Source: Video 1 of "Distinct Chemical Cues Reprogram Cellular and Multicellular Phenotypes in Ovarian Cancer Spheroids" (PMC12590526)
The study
The authors grow OVCAR-3 human ovarian cancer cells in suspension over agarose, where they aggregate first into solid masses ("moruloids") and, by about day 9-10, into hollow spheroids ("blastuloids"): a layer of cells around a central cavity, the lumen, with a matrix coat outside. They film these spheroids and test how the chemistry of the medium affects them.

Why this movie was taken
It is part of the basic description of blastuloids, with no chemical treatment stated. The cells constitutively express cytoplasmic GFP (green), so green marks cell bodies; it does not report junctions, matrix or fluid, and the lumen is unlabelled. Single panel, fluorescence time-lapse; live imaging was at 37 °C, normally with 5% CO2. The printed clock runs from 0 to 1730 min over 174 frames, so about 10 min per frame. Scale bar 100 µm. The caption mentions one blastuloid; other green cells and clusters in the field are not identified.

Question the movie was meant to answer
What happens to the shape and size of a blastuloid and its lumen over many hours in culture?

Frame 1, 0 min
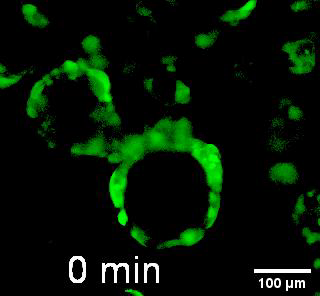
The blastuloid is a hollow sphere of OVCAR-3 ovarian cancer cells around a lumen, with a matrix coat outside that carries no label here. In epithelial cysts generally, cell-cell junctions seal the wall, ion transport draws water into the lumen, and the resulting pressure stretches the cells while their actomyosin cortex and the matrix resist. Lumen size therefore reflects a balance between fluid gain, leakage and wall tension. Whether this spheroid works the same way is what following its shape and size over about 29 hours can begin to test; pressure itself is not measured.

At the start the blastuloid is already inflated: cytoplasmic GFP outlines a rounded lumen about 150-160 µm across, free of labelled cells. Its wall is uneven. On the side facing the neighbouring cluster, cells are heaped several deep, whereas on the opposite side they form a thin, apparently single layer, some flattened along the lumen as if stretched. The dark gaps between them may be very thin or weakly expressing cells rather than holes, and the smooth, round lumen suggests the wall is holding. A second ring of cells abuts the thick side and probably surrounds its own, smaller cavity, about 120 µm across, though this plane cannot show whether the two lumens connect.

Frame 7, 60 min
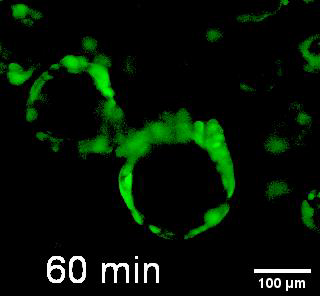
The blastuloid stays sealed enough to hold its shape and probably gains a little volume. Its lumen remains smooth and round, widening gradually by about 7% between the two side walls and 4% along the other axis, with no abrupt collapse. Continued fluid entry would explain this, but so would a section through a slightly wider part of a tilting sphere, so one hour cannot settle it for the blastuloid alone.

The adjoining ring widens more clearly, from about 120 to 130 µm across, roughly 30% more volume if spherical. Two cavities growing together make fluid uptake by both walls the simpler reading.

Meanwhile the wall cells keep their order around the lumen as the blastuloid shifts and turns by about 10°, while the adjoining ring turns only a few degrees. This could be passive rolling of a floating sphere or collective cell migration, which rotates other epithelial cysts; the movie does not yet separate them. On the thin side, the side-wall cells and their neighbours become narrower and more drawn out, as stretching would predict. The thick side stays heaped, so its cells have not spread to even out the wall.

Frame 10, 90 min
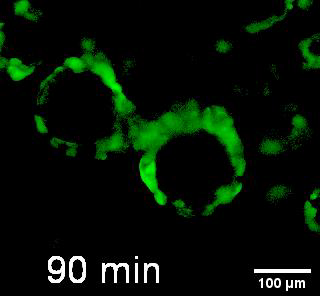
The blastuloid suddenly deflates, probably by leaking lumen fluid through a brief break in its wall. From 60 to 80 min its lumen stays near 163 µm across. Within the next 10 min it falls to about 137 µm along both axes, a loss of roughly 40% of its volume if it is spherical. A drop this fast fits outflow under pressure better than slow reabsorption. Contraction could help expel the fluid, but no breach or jet is visible because the fluid is unlabelled.

The wall cells shorten and thicken as the lumen shrinks: the drawn-out side-wall cell becomes stubby, as expected if stretched cells recoil elastically when pressure falls. They keep their order, and the lumen stays round, so the wall shrinks without coming apart. A shifted section could mimic part of this, but unrelated clusters look the same before and after, and the matching shrinkage and cell thickening favour real deflation. The neighbouring ring is drawn about 10 µm closer and not only escapes the collapse but keeps widening, to about 140 µm, arguing against a freely shared lumen.

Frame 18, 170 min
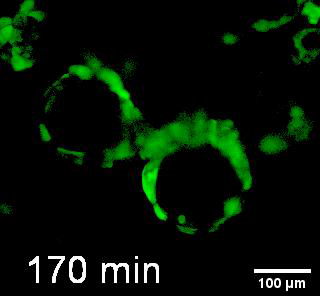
The blastuloid is refilling, which suggests that its wall has resealed and fluid is again entering faster than it leaks out. Over 80 min the lumen widens gradually by about 7-10% along both axes, to nearly 150 µm. If it is spherical, that is a volume gain of roughly a quarter, still short of its size before the collapse. Quick loss followed by slow recovery fits a transient leak followed by steady fluid uptake, probably driven by ion transport. It also weakens the idea that the earlier shrinkage was only a shifted section.

The wall cells on the thin side yield again as the lumen grows: the side-wall cell becomes longer and slimmer, and a cell at the far pole flattens into a thin sliver. One neighbour instead rounds up, keeping only a thin tail along the wall. It could be preparing to divide, losing adhesion or simply crossing the focal plane. The thick side still bulges several cells deep, so the softer, thin side probably takes up most of the stretch.

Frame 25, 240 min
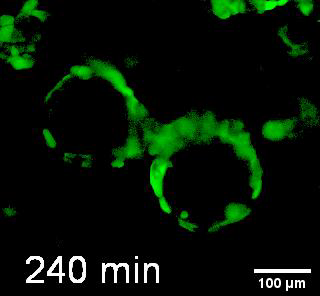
The blastuloid keeps refilling at much the same slow pace, so uptake still outruns leakage. Its lumen stays smooth and round and gains about 4% in width, to roughly 150 µm, which is about 5 µm per hour and not clearly different from the rate just after the collapse. No second leak appears, so the wall is evidently holding. The neighbouring ring fills alongside it, widening by about 7% to just over 150 µm, so the two cavities are now nearly the same size.

The wall cells adjust unevenly. The arm descending from the thick side narrows to about one cell deep, so its cells may be spreading or sliding past each other, although the crest stays heaped. The cell that had rounded up does not divide; it broadens along the wall and keeps its tail, making mitosis less likely. The opposite side-wall cell shortens slightly, and a small bump appears beside it on the lumen side, so stretch is not simply shared across the thin side, as I suggested earlier.

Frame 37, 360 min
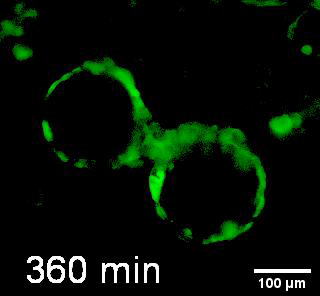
The blastuloid is still gaining fluid slowly and steadily, at about 6 µm of lumen width per hour. Its lumen widens by about 7-9% along both main axes, to roughly 165 µm, which restores the size it had before the collapse at 90 min. No second drop appears, so uptake still exceeds leakage, although some change in focus makes the exact volume uncertain.

The wall accommodates the growth by spreading its cells. The cell that had rounded up flattens along the wall and extends a second thin process toward the descending arm, narrowing the gap between them; this supports retained adhesion rather than detachment or division. The arm's lower cells lengthen into a slender layer, while the crest stays heaped. At the far pole, a sliver fades, perhaps thinned or out of plane. The neighbouring ring widens by about 6%, to just over 160 µm, consistent with separate filling of its own cavity, though a focal shift could contribute.

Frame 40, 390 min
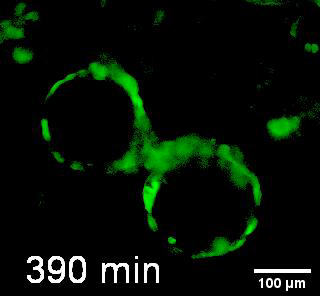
The blastuloid's wall rearranges under stretch without deflating. Between 370 and 380 min the two cells of the descending arm part at the narrow neck that joined them, and a gap about 20 µm long in cytoplasmic GFP is still there at 390 min. The lower cell is shorter and now meets the process of the flattened cell near the far pole, so one gap closes as another opens.

The lumen stays round and is, if anything, a few percent wider, unlike at 90 min. Cell bodies have therefore probably recoiled from a tense contact while a very thin cell, a process or matrix still seals the wall; slight turning of the sphere could also move a connecting cell out of plane. Both spheroids turn together by about 5-6°, which swings the blastuloid roughly 25 µm around its neighbour while their lumen centres stay about 240 µm apart, so the cellular bridge holds as a firm link.

Away from the blastuloid, a round cell becomes two smaller, touching round bodies within 10 min, probably a division, though fragmentation or a second cell entering focus is possible.

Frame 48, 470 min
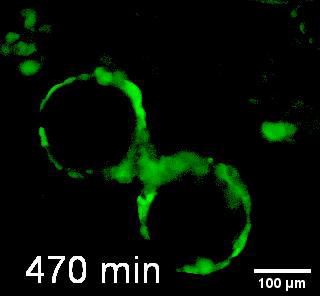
The blastuloid holds its volume for 80 min despite the gap in its wall, strengthening the view that a thin, poorly visible cell layer still seals it. Its lumen stays round and changes by no more than a few percent, so fluid gain and loss look roughly balanced.

The two arm cells remain apart until 460 min, then are joined by 470 min through a slender neck as the lower cell lengthens into a spindle. Renewed spreading could explain this, but the blastuloid also shifts in those 10 min, so an existing link may have turned into the plane. Near the far pole, the small rounded cell body and its sliver fade by 440 min and are gone by 460 min, leaving about 75 µm without detectable GFP. They have probably left the plane or flattened; cell loss is possible, but a large leak is unlikely.

The neighbouring ring widens by about 5% along both axes, and its thin-side cells draw out and link up, suggesting its separate cavity is still filling.

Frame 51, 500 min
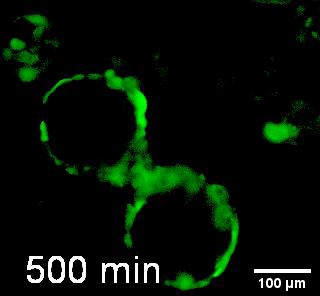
The blastuloid keeps its volume while turning together with its neighbour, so this interval is mostly movement of the whole structure, not inflation or leakage. Its lumen stays round at roughly 170 µm between the side walls, with no change beyond measurement error. Mainly after 480 min, the line joining the two lumens swings by about 10° while their separation barely changes, and the wall cells turn by a similar angle. The cellular bridge therefore behaves as a firm mechanical link. Passive rocking explains this more simply than migration of each wall around its own lumen.

The two arm cells, joined by a slender neck until 480 min, form a thicker, continuous band by 490 min. The flattened cell's free process shortens by about 15 µm at the same step, leaving a wider gap in labelled cells. Spreading and retraction are possible, but turning probably moved different parts of these cells into the plane. The stable volume again argues that the gap is sealed.

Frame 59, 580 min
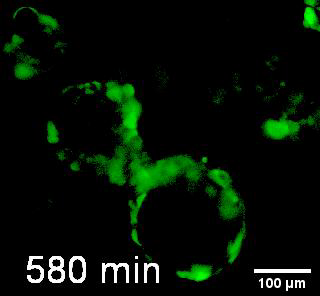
The neighbouring ring, not the blastuloid, now deflates, probably by venting its lumen fluid. Between 500 and 510 min its lumen falls from about 170 to 130 µm across, losing roughly half its volume if spherical, and by 530 min it is near 125 µm, about a 60% loss. Its stretched wall cells shorten and thicken at the first step, including those on its heaped side, as elastic recoil after pressure loss would predict. Through 580 min it barely refills, so its wall may still leak or uptake may be slow. No breach is visible.

The blastuloid keeps its round lumen, briefly a few percent narrower and then back to about 170 µm. With the reverse case at 90 min, this strongly suggests two separately sealed cavities. It does shift about 20 µm toward its neighbour as that one shrinks, probably pulled through their bridge.

Its arm parts from the flattened cell by 510 min, then thins to a faint strand by 580 min. A fine process briefly appears along the opposite wall, supporting a seal by very thin cells.

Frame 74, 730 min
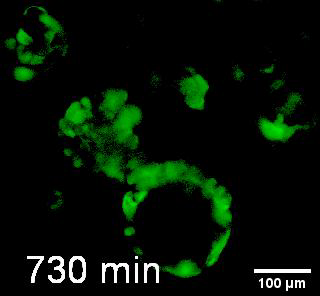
Both cavities lose volume, the neighbour first and then the blastuloid, so rapid deflation followed by slow filling now looks like a recurring behaviour. Through 660 min both lumens widen, the neighbour's from about 130 to 140 µm, consistent with continued fluid uptake. The neighbour then narrows from 670 min, and by 690-700 min rounded cells and hazy GFP occupy the site of its lumen. Its outline shrinks much less than its lumen, so some of this may be a section grazing the wall of a tilted, collapsed sphere.

The blastuloid goes on filling through its neighbour's collapse, at the same steady pace, and reaches about 184 µm at 700-710 min, the largest it has been and roughly 30% more volume than at 580 min. The absence of a jump argues against fluid passing from one cavity to the other. It then drops to about 166 µm by 720 min and 152 µm by 730 min along both axes, losing close to half its volume if spherical. Its upper side-wall cells bunch into a thicker band, closing the gap beside the crest, and a slender cell on the opposite wall is reduced to a small round body. Leakage with elastic recoil is again likeliest, though no breach is visible. The staggered timing still favours separate cavities; since the blastuloid fails only 20 min later, at its widest, either its own stretch or strain through the shared bridge could have triggered it.

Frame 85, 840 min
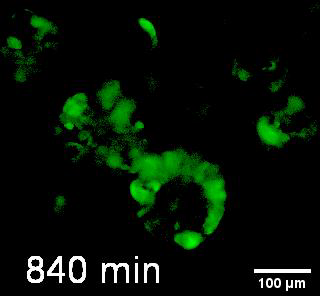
The blastuloid's leak stops briefly and then resumes, taking it from two-thirds to barely more than half its peak width. It finishes shrinking by about 740-750 min, near 146 µm, and holds there to 780 min with hardly any refilling, about 3%. By 800 min it has narrowed by nearly a fifth along both axes, to about 122 µm, losing roughly 45% of its volume if spherical, and after another short pause it shrinks again from 820 min. The pauses suggest that the wall reseals only partly or for short spells before giving way again; no breach is visible.

The wall cells recoil with the lumen: the slender side-wall cell shortens, thickens and joins its neighbours in a continuous band. Along the opposite wall, faint cell bodies dim during the pause but become clearer by 800 min, supporting a seal by very thin cells.

By 840 min the lumen is about 100 µm across and contains hazy GFP. Shed cells are possible, but unrelated clusters also fade or vanish after 820 min, so a shifted plane probably exaggerates this last narrowing. The neighbour remains collapsed, without clear refilling.

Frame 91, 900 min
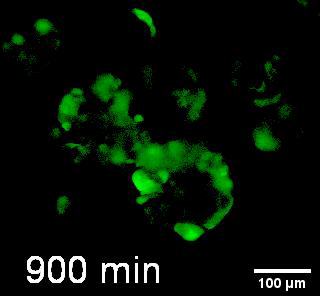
The blastuloid has stopped deflating and is probably refilling slowly, which suggests its wall has resealed again after the losses around 800-840 min. From 840 to 900 min its lumen widens gradually by roughly a fifth or more toward the thin side but hardly changes along the other axis, so the volume gain is uncertain. The outer wall moves out only about 5%: much of the new space comes from the wall itself thinning.

One cell takes up most of that strain. The lower side-wall cell lengthens and slims from about 30 to 15 µm, steadily from 860 min, and bends where it meets its stubby neighbours. Those neighbours and the far-pole cell barely change, so stretch is concentrated locally, probably because this cell is more compliant or less supported. Tilting could contribute, since unrelated clusters enter and leave the plane. The faint GFP in the lumen persists only as changing specks, so shed cells remain unproven. The neighbouring spheroid stays collapsed.

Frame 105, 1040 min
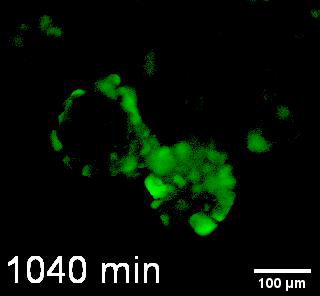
The neighbouring spheroid refills while the blastuloid deflates again, so their cycles remain out of step. The neighbour's collapse is therefore reversible: from 920 min its lumen reopens gradually, from about 107 µm at 940 min to roughly 135 µm. Its outer-wall cells thin from a thick clump into slivers, and its lower wall moves outward, as steady fluid uptake into a resealed cavity would predict.

The blastuloid gains little up to 970 min, though its lower side-wall cell is drawn into a slender arc. Within the next 10 min that cell becomes short and thick, the far-pole cell rounds up, the outer wall draws in by about 10 µm, and the lumen loses much of its clear space. Crowding continues to about 1020 min and then slows. Leakage with elastic recoil again fits best, though no breach is visible; unrelated clusters change little at the drop itself. The neighbour was already filling and shows no sudden jump, arguing against direct fluid transfer.

Cell bodies now appear within the former lumen. They could be crowded wall cells or shed cells; a shifted plane may contribute, since unrelated clusters also fade later.

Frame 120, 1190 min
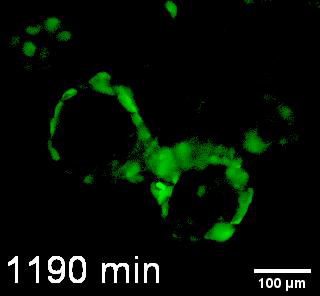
Both spheroids now fill at the same time, probably because each wall has resealed and draws fluid from the medium. Shared filling argues against fluid shuttling from one cavity to the other. The blastuloid's lumen reopens gradually from a crowded remnant to a rounded space roughly 120 µm across, while the neighbour's widens from about 137 to 155 µm. No sudden drop appears in either.

The blastuloid's wall cells return to a stretched arrangement: its lower side-wall cell slims into a bar, the rounded far-pole cell tapers, and the outer wall beside them moves outward by about 30 µm. A small body beside the brightest cell merges into the wall by 1090 min, and most other bodies inside the lumen fade by 1160 min. This favours crowded wall cells over shedding, although one speck remains and unrelated clusters also change focus.

The neighbour's scattered thin-side cells lengthen and link into a nearly continuous layer by 1140 min, while its heaped side changes less.

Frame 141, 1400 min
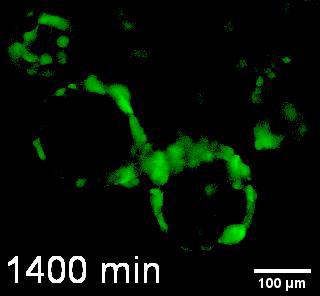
Both spheroids keep filling, so their walls have probably stayed sealed since the last refill began. The blastuloid's lumen widens from about 121 to 146 µm along both axes, roughly a 70-75% volume gain if spherical. Most of that comes before 1300 min, so leakage and wall tension probably begin to offset uptake. The neighbour's lumen grows by about 8%, to nearly 170 µm, and slows even sooner. Other clusters change focus, so section shifts may contribute, but the matching wall strain supports inflation.

The wall cells again stretch unevenly. The blastuloid's side-wall bar slims, and the opposite arm cell straightens, lengthens and stands apart from the heaped side by 1300 min. Its stubby far-pole cell moves outward with little change. The neighbour's thin-side layer draws into a filament by 1300 min, then breaks into fragments. By 1400 min a labelled gap of about 80-90 µm remains without deflation, so a layer too thin to see, out of plane, or the unlabelled matrix probably maintains the seal.

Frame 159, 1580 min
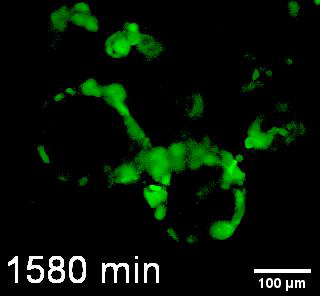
The blastuloid deflates again, most likely through another brief leak after a long balance between fluid uptake and leakage. From 1400 to 1540 min its lumen holds at roughly 145-150 µm, so the earlier filling has levelled off. Within the next 10 min it falls to about 120 µm, a fifth narrower and roughly half its volume if spherical, and through 1580 min it regains almost nothing. No breach is visible, and unrelated clusters barely change at that step.

The wall cells recoil together at 1550 min: the slender side-wall bar thickens, the far-pole cell rounds, and the opposite arm cell shortens into a broad body with a knob. In the wall between them, faint slivers contract into clearer cell bodies, strengthening the case for very thin cells covering the gap. A small round body outside the heaped side could be a bleb or an extruded cell.

The neighbour stays mostly inflated, again supporting separate cavities. A fine process spans part of its thin side from 1460 to 1550 min, then fragments. Its lumen narrows from about 171 to 160 µm, beginning in the same 10 min as the blastuloid's loss; tilting, pull through the bridge or a small leak of its own could explain this.

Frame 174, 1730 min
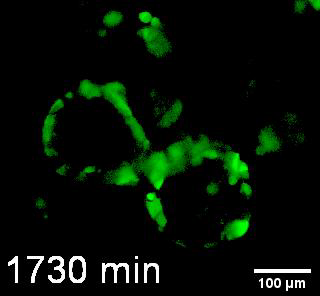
The blastuloid refills while its neighbour loses volume, so their cycles are again out of step. Its wall has probably resealed: the lumen widens gradually by about 17% along both axes, to roughly 140 µm, or about 60% more volume if spherical. Its wall cells stretch again. The arm cell slims, and the side-wall bar thins until 1680 min, then separates by 1700 min from the still-plump far-pole cell. The lumen does not collapse at that gap, so a very thin layer or matrix probably still seals it. A faint body over the lumen becomes compact by 1730 min; it could be a shed cell or part of the wall near this plane.

The neighbour first holds near 160 µm while a thin filament reappears along its thin side. Between 1620 and 1630 min its lumen drops by about 10%, to about 144 µm, and that filament recoils into a thick band in the same step, favouring a partial leak over tilting alone. It then widens slightly, to about 148 µm. Over 29 hours, both spheroids showed repeated slow filling and faster loss, consistent with intermittent leakage from separate cavities; pressure and rupture remain inferred.

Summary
The blastuloid works as a leaky, elastic, fluid-filled shell. Its wall probably draws fluid inward by ion transport, stretching the cells until a seal fails, fluid escapes, and the cells recoil and reseal. Only lumen size and cell shape are seen; pressure, transport and breaches are inferred.

The lumen began about 155-160 µm across, fell from 164 to 137 µm between 80 and 90 min, then filled slowly for ten hours to its maximum, about 184 µm, at 700-710 min. It dropped to about 147 µm by 740 min and, after a pause, to about 122 µm by 800 min and 100 µm by 840 min. A weak refill ended in a collapse between 970 and 980 min that left a crowded remnant. It reopened to about 145 µm by 1400 min, held to 1540 min, fell to about 120 µm by 1550 min and had recovered to about 140 µm at 1730 min. Wall cells slimmed during filling and thickened during each loss. The attached spheroid cycled largely on its own schedule: it filled from about 120 to 170 µm by 490 min, lost about half its volume at 500-510 min, collapsed at 670-690 min, reopened from 920 min to about 170 µm, then narrowed in steps at 1540-1560 and 1620-1630 min.

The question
The movie largely answers it for shape and size. The blastuloid neither grows steadily nor stays fixed: its lumen swells over hours, shrinks within minutes to tens of minutes and reopens, while the whole structure shifts, turns and stays joined to its neighbour. The clearest evidence is the 80-90 min drop, the lumen at its widest at 710 min, the crowded remnant at 1040 min and the reopened lumen at 1730 min. Single drops take one or a few 10-min frames, while refilling usually adds about 5-10 µm of width per hour. Losses in the blastuloid are irregular, separated by roughly one to ten hours, so no fixed period is established. Volumes assume a sphere, and focus changes make the 840 and 1040 min minima least certain; at the sharpest drops, unrelated clusters barely change, so those are not focus jumps. The cause remains unresolved: leakage fits best, but active contraction could contribute. Similar lumen fluctuations are reported in other OVCAR-3 and patient-derived blastuloids (PMC8358442), and pancreas organoids also inflate, collapse suddenly and re-expand, which a pressure-and-rupture model reproduces (PMC7903752).

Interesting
1. The wall stays inflated despite gaps of 75-90 µm in cytoplasmic GFP. In the same study's E-cadherin movie, inflated lumens are bordered by a very thin, nearly continuous junctional layer that thickens into rounded cells on collapse, so very thin cells are the likelier seal, with the matrix as a possible support. I am fairly confident that the wall is sealed, less so by what; membrane and junction labels in this spheroid with 3D imaging and a dextran-exclusion test would tell.

2. The attached spheroids share a cellular bridge but mostly inflate and deflate out of step, and neither jumps in size when the other collapses. Separate lumens are likely. Whether one collapse strains the other is a guess: the blastuloid failed 20 min after its neighbour's collapse at 690 min, and the neighbour narrowed slightly as the blastuloid dropped at 1550 min. Dye injected into one lumen, and laser puncture of one wall, would test both.

3. The side facing the neighbour stays heaped while selected thin-side cells take most of the strain. Stiffness, adhesion or reinforcement by the bridge may differ; I am confident of the uneven strain, not its cause. Cell tracking, myosin and matrix imaging, and local laser ablation could separate these.

